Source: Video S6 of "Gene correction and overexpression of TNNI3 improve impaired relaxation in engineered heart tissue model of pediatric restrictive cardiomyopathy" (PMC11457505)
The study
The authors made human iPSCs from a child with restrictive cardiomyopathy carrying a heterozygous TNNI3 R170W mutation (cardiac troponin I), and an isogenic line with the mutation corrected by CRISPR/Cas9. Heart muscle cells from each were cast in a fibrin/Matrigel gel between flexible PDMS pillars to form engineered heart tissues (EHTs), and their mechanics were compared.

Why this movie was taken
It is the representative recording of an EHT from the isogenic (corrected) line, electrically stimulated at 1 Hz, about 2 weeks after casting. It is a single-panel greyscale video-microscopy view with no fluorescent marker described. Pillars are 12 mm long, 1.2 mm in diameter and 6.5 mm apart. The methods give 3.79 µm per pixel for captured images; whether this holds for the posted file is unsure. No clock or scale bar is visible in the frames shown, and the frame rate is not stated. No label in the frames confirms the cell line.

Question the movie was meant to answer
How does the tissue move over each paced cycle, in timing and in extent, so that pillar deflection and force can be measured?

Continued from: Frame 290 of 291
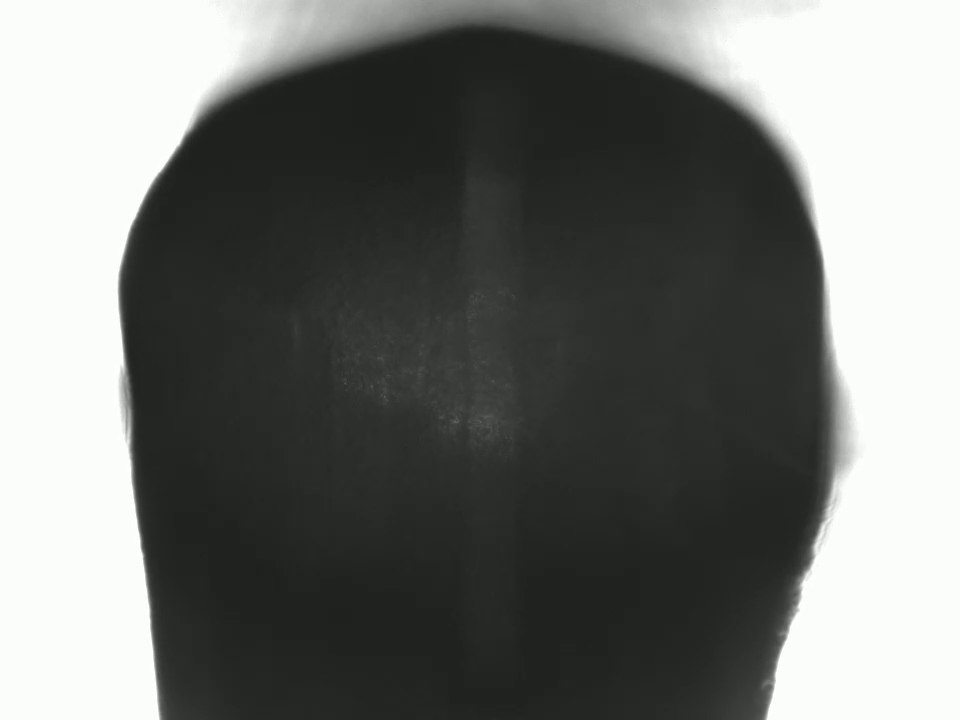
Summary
This engineered heart tissue works as a muscle strip pulling on a spring. In heart muscle generally, calcium relieves troponin I's block on actin and myosin shortens the cells. Calcium removal then restores the block, while pillar and tissue recoil re-lengthen the strip. None of these molecular steps is visible here.

The tissue made ten similar twitches in 291 frames, peaking near frames 6, 35, 63, 94, 124, 153, 182, 212, 241 and 270. The mean cycle of about 29 frames fits 1 Hz pacing filmed near 30 frames per second. Frame 1 was already partly shortened, not at rest.

In a typical beat, the cap moved inward from about frame 116, neared full shortening by 121 to 122, held until 125, and was nine-tenths re-lengthened by about 133. The last tenth was recovered slowly before the next onset at 146. Resting position and stroke stayed stable throughout, with no visible fatigue or contracture.

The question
The movie answers this partly. Timing within a beat is fairly clear. Shortening takes about seven frames, most of it within five, and the fast part of re-lengthening takes about seven to eight (roughly a quarter of a second if 1 Hz capture is one-to-one). The tissue then spends about a third to a little under half of the cycle near rest, still creeping out at first (frames 42–55, 131–146, 248–263). Some images repeat and others jump, so single-frame speeds are unreliable.

Extent is clear as motion of the tissue around the pillar: about 2.3 to 2.4 percent of the strip's greatest width, some 60 to 65 µm if the published scale holds (compare frames 115 and 124). The cap and the speckled tissue beneath it move nearly together, so the cap probably follows the pillar closely. Force is not answered, because the pillar itself is not clearly seen, its stiffness is needed, and only one end of the tissue is in view. Resting tension also remains unmeasured.

The effect of correcting the mutation is untested by this movie alone. In the paper's companion recording of one mutant tissue (Video S5), the cap's stroke is smaller in image units (about 10 against 16.5 pixels), while its fast return takes a similar number of frames. One tissue of each, in different views, cannot establish a difference.

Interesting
1. The third beat came about two frames early, and the next interval was longer, returning to the original rhythm. A spontaneous beat making the tissue refractory to one pulse could do this. Uneven frame capture is more likely, because repeated and skipped images cluster around the early onset and repeats fall in the long rest after it. Confidence is moderate. Record the stimulus marker with voltage or calcium imaging at a higher frame rate.

2. The broad end moved almost as a block: speckled tissue beneath the cap travelled about nine-tenths as far as the cap, while the flanks nearer the strip's body moved only about a third as far along the axis. Most shortening therefore probably lies in the muscle between the pillars. Confidence is high for the pattern and moderate for its cause. Map strain along the whole strip and compare it with sarcomere alignment.

3. The lower flanks spread by about 1.5 percent during shortening and drew in during relaxation, unequally between sides (frames 115–124, 272–276). This fits thickening. Much of the inequality comes from the whole end swaying about two pixels sideways with each beat, so uneven muscle or matrix is not needed to explain it, and tilt could contribute. Confidence is moderate for thickening. Film from two angles, then section and stain for cardiomyocytes and matrix.

4. Every return ended in a slow tail of about a tenth of the stroke. Lingering cross-bridges or viscoelastic recovery of tissue and pillar could each produce it. Confidence is high for the tail and low for its cause. Repeat with a myosin inhibitor and with imposed passive stretch.

